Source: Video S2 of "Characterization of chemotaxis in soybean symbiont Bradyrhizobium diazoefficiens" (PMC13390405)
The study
The authors delete the three predicted cheA genes (chemotaxis histidine kinases) of the soil bacterium B. diazoefficiens USDA110, singly and in combination, and test what each contributes to chemotaxis and motility.

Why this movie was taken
It is part of the single-cell tracking of each strain in liquid without an imposed gradient; this one is the ΔcheA1 deletion mutant. Cells are stained with SYTO9 (green, a nucleic acid dye that labels whole cells; flagella are not labelled) and held between slide and coverslip at 30°C. The legend says motility medium, the methods say saline. Single panel, confocal fluorescence, stated rate about 17 frames per second. The printed clock runs from 00:02 to 00:59, apparently min:s, although the methods describe 30-second recordings, so real timing is uncertain. The bar in the frames reads 20 µm; the legend says 5 µm. The genotype comes from the file's caption, not from a label in the frames.

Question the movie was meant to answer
Do individual cells lacking cheA1 move in liquid, and if so, how?

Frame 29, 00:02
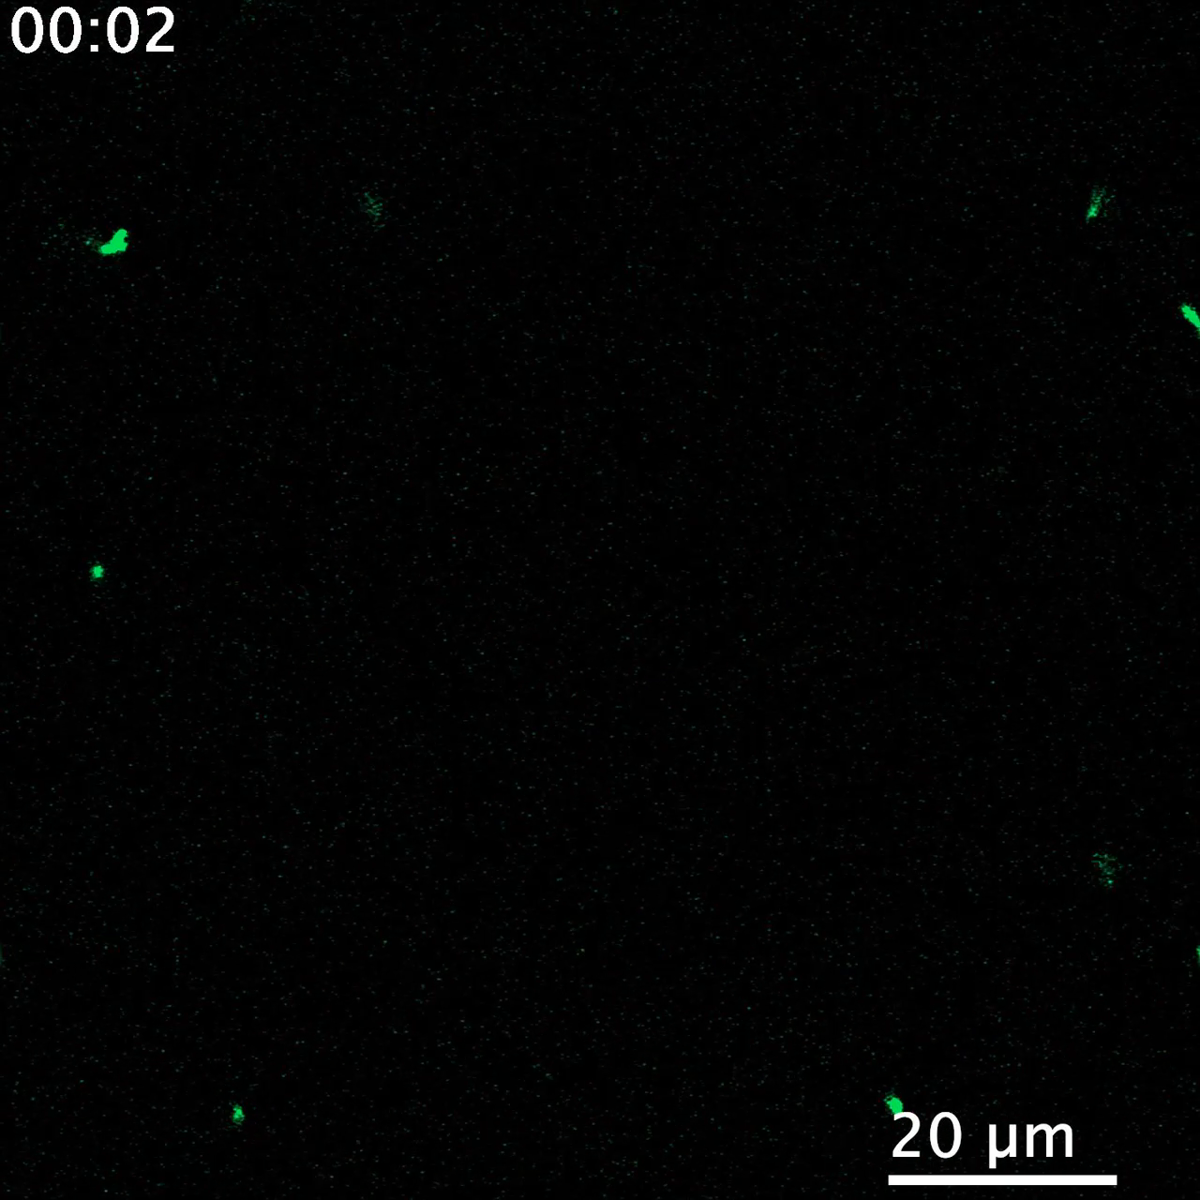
These are single cells of *Bradyrhizobium diazoefficiens*, a soil rod that swims toward soybean roots before nodulation. Other work shows it carries two flagellar systems: a subpolar flagellum and inducible lateral flagella (PMC4823718). In the usual bacterial scheme, membrane chemoreceptors control the kinase CheA, which phosphorylates CheY; phospho-CheY then acts on the flagellar motor to change its direction or speed. CheA therefore steers rotation but does not power it, since ion flow through the motor does that. Cells lacking cheA1 could still swim, perhaps with altered turns or speed, and the other two CheA kinases might compensate. With no imposed gradient, the movie tests basal swimming rather than chemotaxis.

One cell already appears to swim: in the first clock second, before this frame, a rod near the upper right winds about 12 µm through the section at roughly 13 µm/s by the printed bar and clock, then is gone. The cells are sparse and mostly well separated, so each can move with little interference from neighbours. SYTO9 marks whole bodies about 1–3 µm across by the printed bar, plausible for this species; a 5 µm bar would make them too small. Compact spots are probably rods seen near end-on, and the bent bright body may be two joined cells. Faint, broken profiles are probably cells out of the focal plane or moving during the scan. SYTO9 does not distinguish live cells from dead.

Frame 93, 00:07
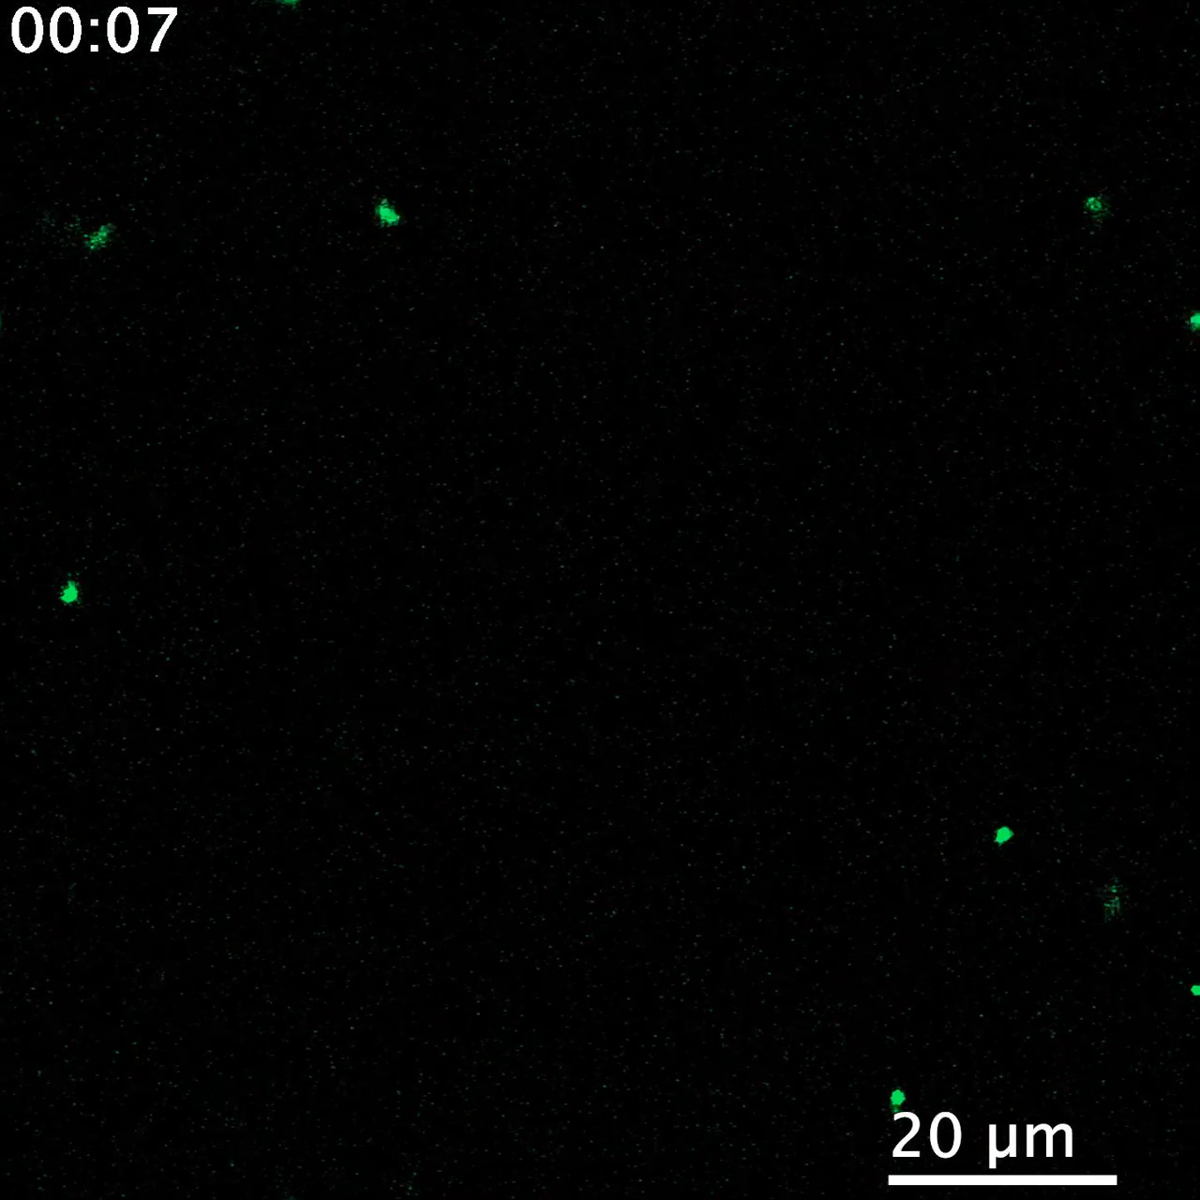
Most of these ΔcheA1 cells are not swimming across the field; they jiggle and turn in place, probably through Brownian motion. The long-lived bodies shift by only about 0.5–3 µm over 5 clock seconds, without a common direction, which is about what diffusion would give a bacterium this size. Several brighten and fade where they are, so their broken profiles now look more like tilting or bobbing through the focal plane than fast travel. Loose tethering to the glass could explain the least mobile ones.

A few other cells do swim. Around 00:04 one in open liquid moves about 8–9 µm in 0.7 clock seconds, slowing from more than 20 to about 3 µm/s by the printed clock and bar before it dims. Around 00:05 another runs almost 9 µm in half a second past the upper-right resident, near 17 µm/s. Neither speed is possible by diffusion, so the motor can turn without CheA1. Just before 00:07 a rod at the bottom edge advances about 6 µm, then goes back along nearly the same line at a similar speed. That looks like a motor reversal, though the cell is blurred at the turning point. The bright cell now in open liquid at the right has also just appeared.

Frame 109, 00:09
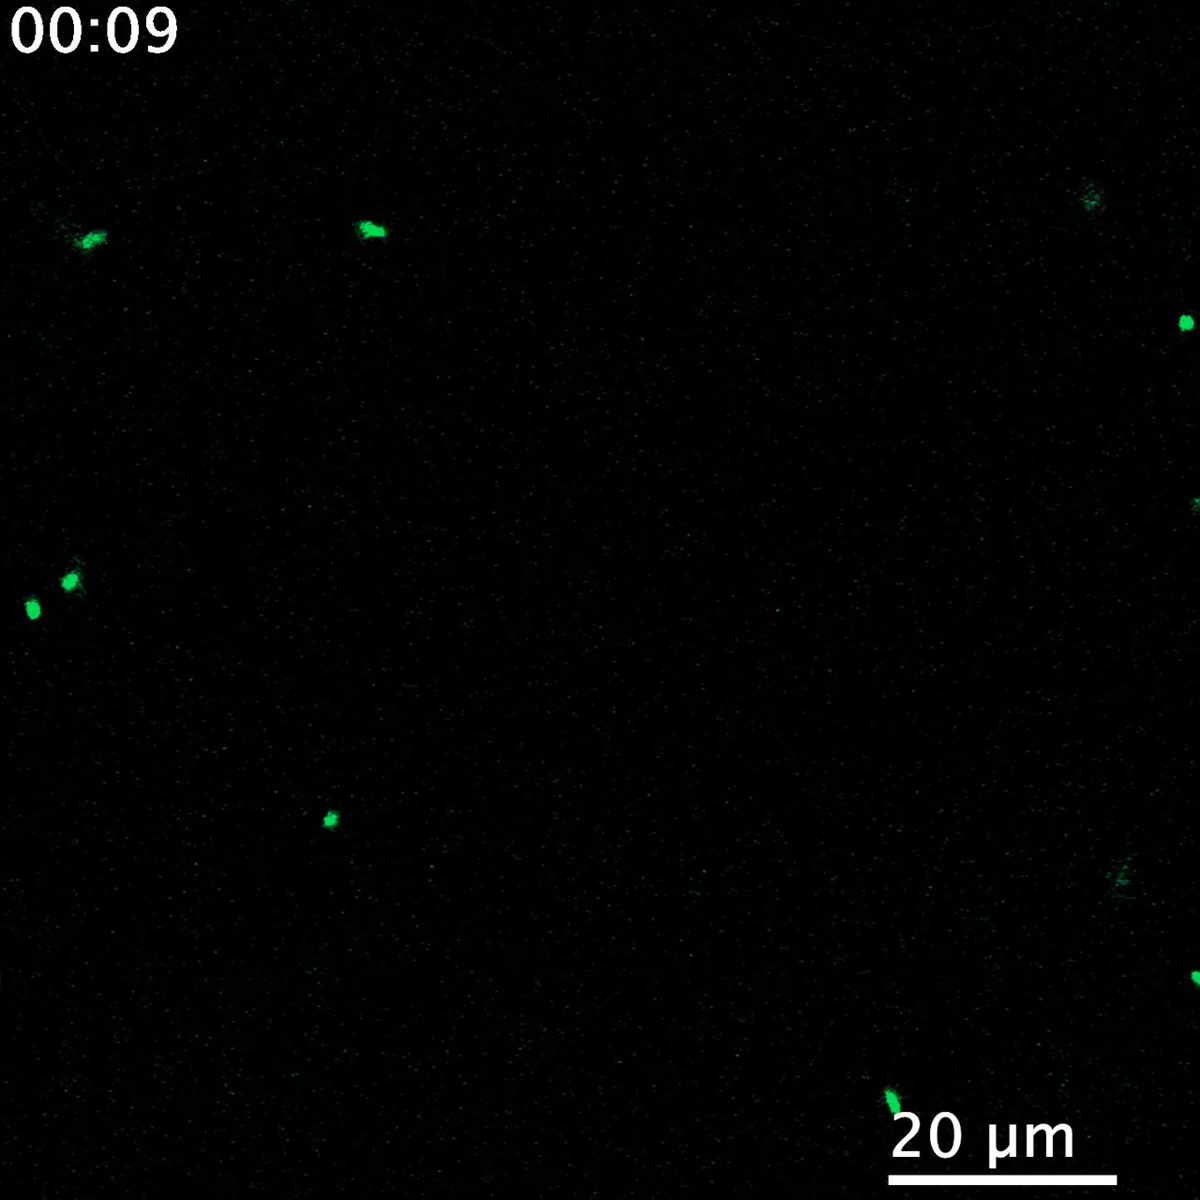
Some ΔcheA1 cells keep swimming in and out of the thin optical section, while most others stay near where they were. The bright cell in open liquid at 00:07 is gone within about 0.2–0.3 clock seconds, another is visible only briefly farther left, and by 00:09 two more have appeared, one beside a long-lived cell. That pair is an encounter, since division takes hours. The other newcomer moves about 2.4 µm between two looks 0.17 clock seconds apart, near 14 µm/s by the printed bar. The faint cells on the right instead dim gradually, as expected from slow drift out of focus. Abrupt arrivals and departures like these are too fast for sinking, so flagellar motors are turning without CheA1.

The resident cells shift only about 1–2 µm by the printed bar and reorient, one near the bottom going from compact to rod-like, which fits rotational diffusion or loose tethering. Why they do not swim is unclear: lost flagella, idle motors or attachment would look alike. No swimmer stays in the section long enough here to show a turn.

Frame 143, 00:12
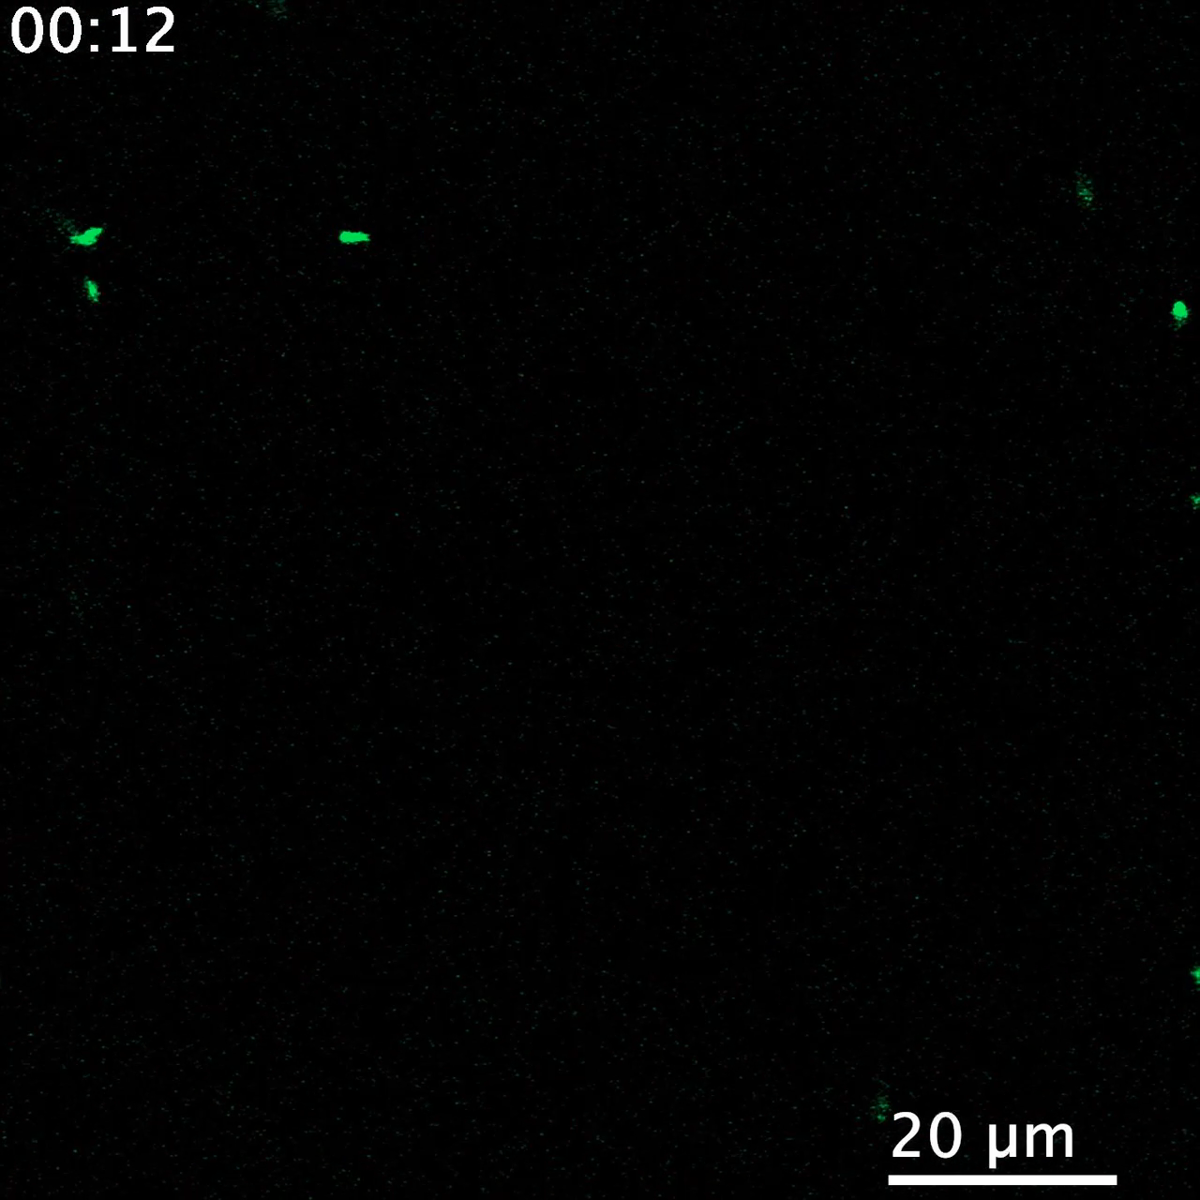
The ΔcheA1 cells still divide into two groups. The cell that met the long-lived cell on the left is gone within a fraction of a clock second while its partner stays, confirming a brief encounter. The open-liquid cell vanishes just as fast. By 00:12 another cell is swimming up toward the bent body: it advances about 5 µm in each of the last two looks, 0.17 clock seconds apart, and its faint profile half a second earlier lies about 14 µm behind on the same heading. That is near 28 µm/s by the printed clock and bar, about the run speed reported for wild-type cells of this species (28.8 µm/s, PMC4823718). Flagella can therefore drive a normal-looking fast run without CheA1. A second faint profile beside the path makes one link ambiguous but would not change the speed much.

The abandoned resident instead fades over 2–3 clock seconds while shifting only about 2 µm, and the bottom cell also dims gradually. Both fit passive drift or sinking out of focus. The rod right of the bent body wobbles and moves about 1.5 µm, as Brownian motion would predict. The bent body keeps its shape and place beside a faint companion, so it is probably joined cells, perhaps stuck to the glass.

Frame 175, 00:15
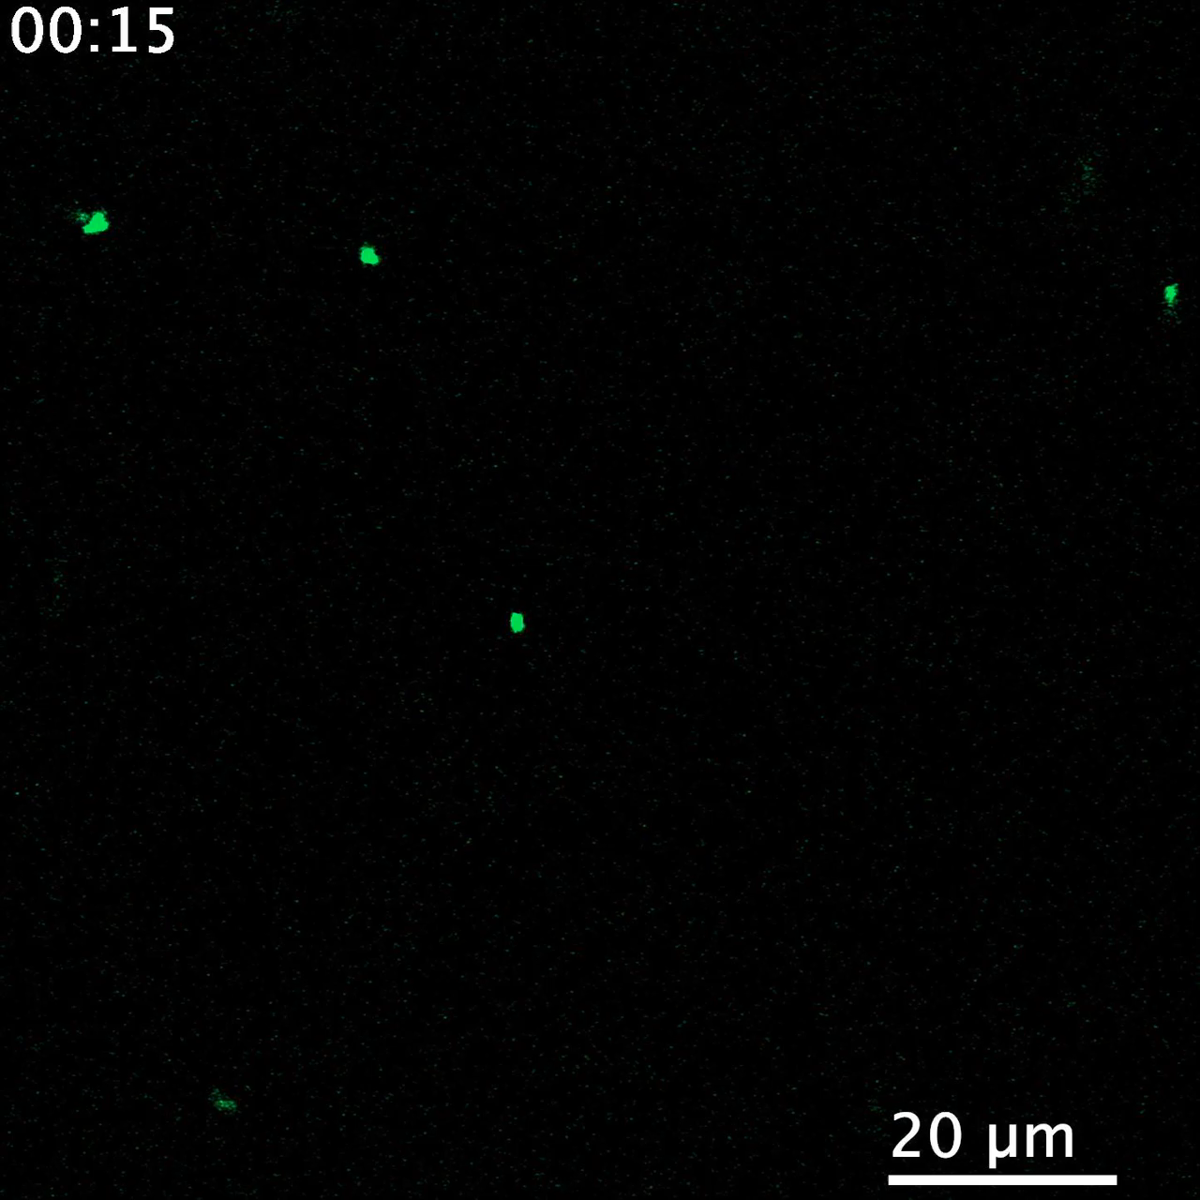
One ΔcheA1 cell makes an unbroken run, and it turns as it passes other cells. The cell below the bent body at 00:12 reaches its edge, veers some 50° and then swims off up and to the right, covering about 16 µm in 0.7 clock seconds at 19–27 µm/s before leaving the field at the top. Diffusion would move it only about 1 µm in that time. Because the turn happens within a cell length of the bent body, contact or drag beside that obstacle could explain it as well as a change in motor rotation.

A second cell appears below the bent body while the first is still visible near the top, so it is not the first one returning. It moves about 4–5 µm in 0.7 seconds, slowing from roughly 8–10 to a few µm/s, then dims. By 00:15 a further cell is starting straight up the open liquid at about 25 µm/s. Others flash into the section once.

The resident rod turns from side-on to compact while shifting about 2 µm, and a lower-left cell brightens slowly, both passive-looking. The bent body also shifts about 1.5 µm and changes outline, so it is not firmly stuck as I suggested.

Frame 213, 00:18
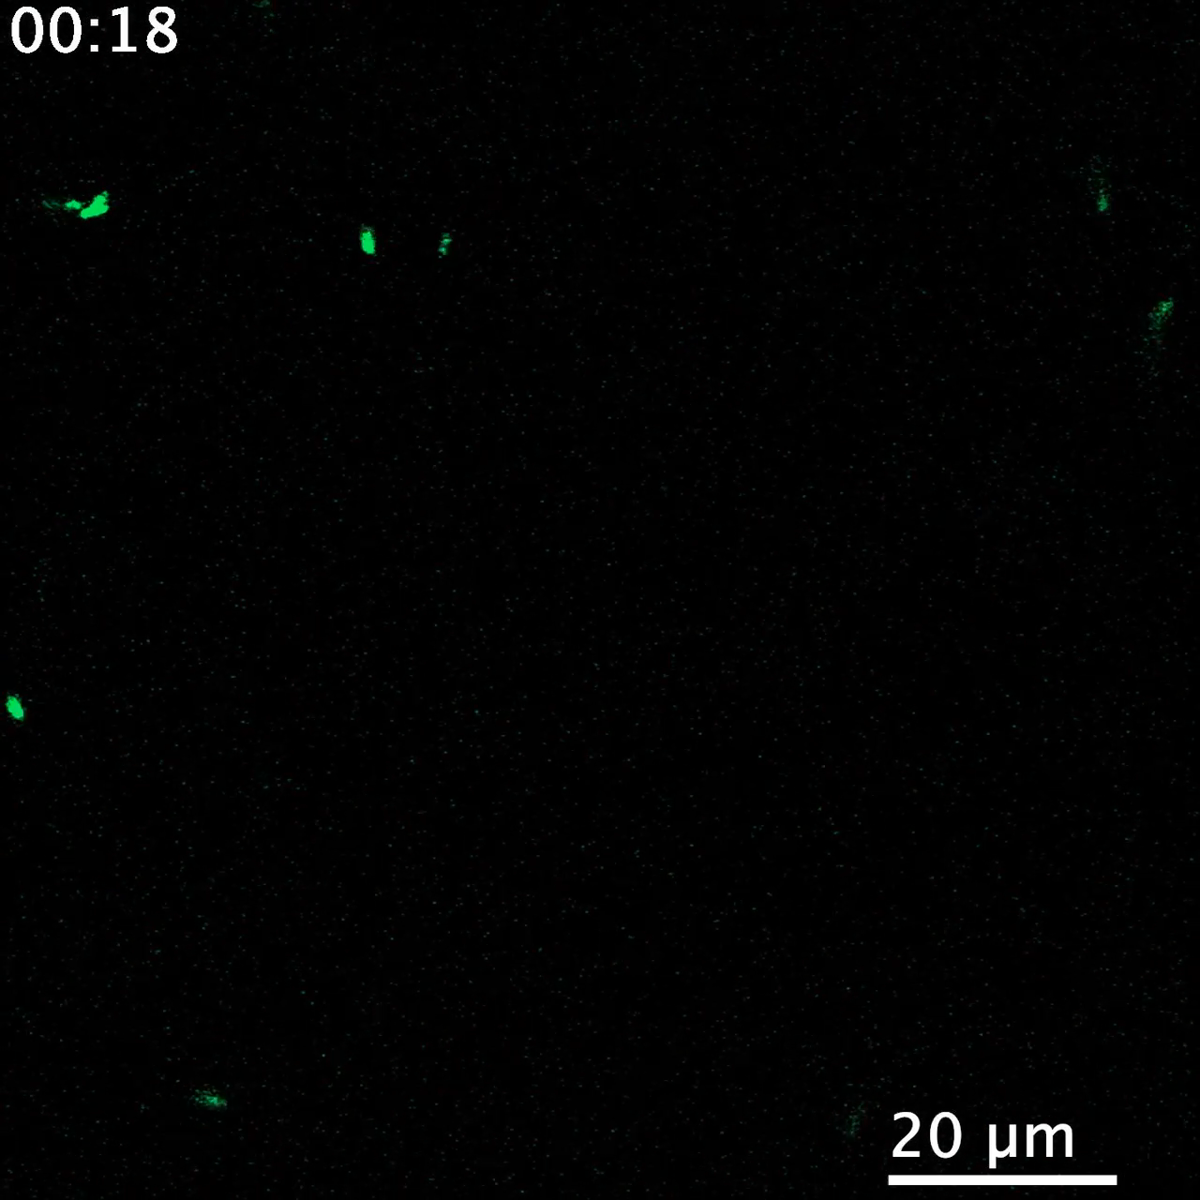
One ΔcheA1 cell changes heading and pace during a run, so swimmers lacking CheA1 can still reorient. On the left a rod swims up and left at about 23–25 µm/s, swings some 60° to head straight left at 15–17 µm/s, then slows irregularly to below 10 µm/s and bends downward as it reaches the edge of the field. Its body swings at the slowest steps. It stays sharp nearly throughout, so a path tilted through depth is an unlikely explanation. Motor pauses or changes in rotation, perhaps still under CheA2 or CheA3, would fit; drag near the glass remains possible.

The open-liquid cell from 00:15 is the plainest run so far: it travels about 26 µm up the field in one clock second, near 25 µm/s, with only slight swerves, then fades out. Another swimmer enters from near the top at about 20 µm/s and is the faint cell now beside the resident rod, passing it by. Two others are caught briefly.

The residents still only jiggle and turn, shifting 1–2 µm, while the lower-left cell brightens and fades again, as bobbing through focus predicts.

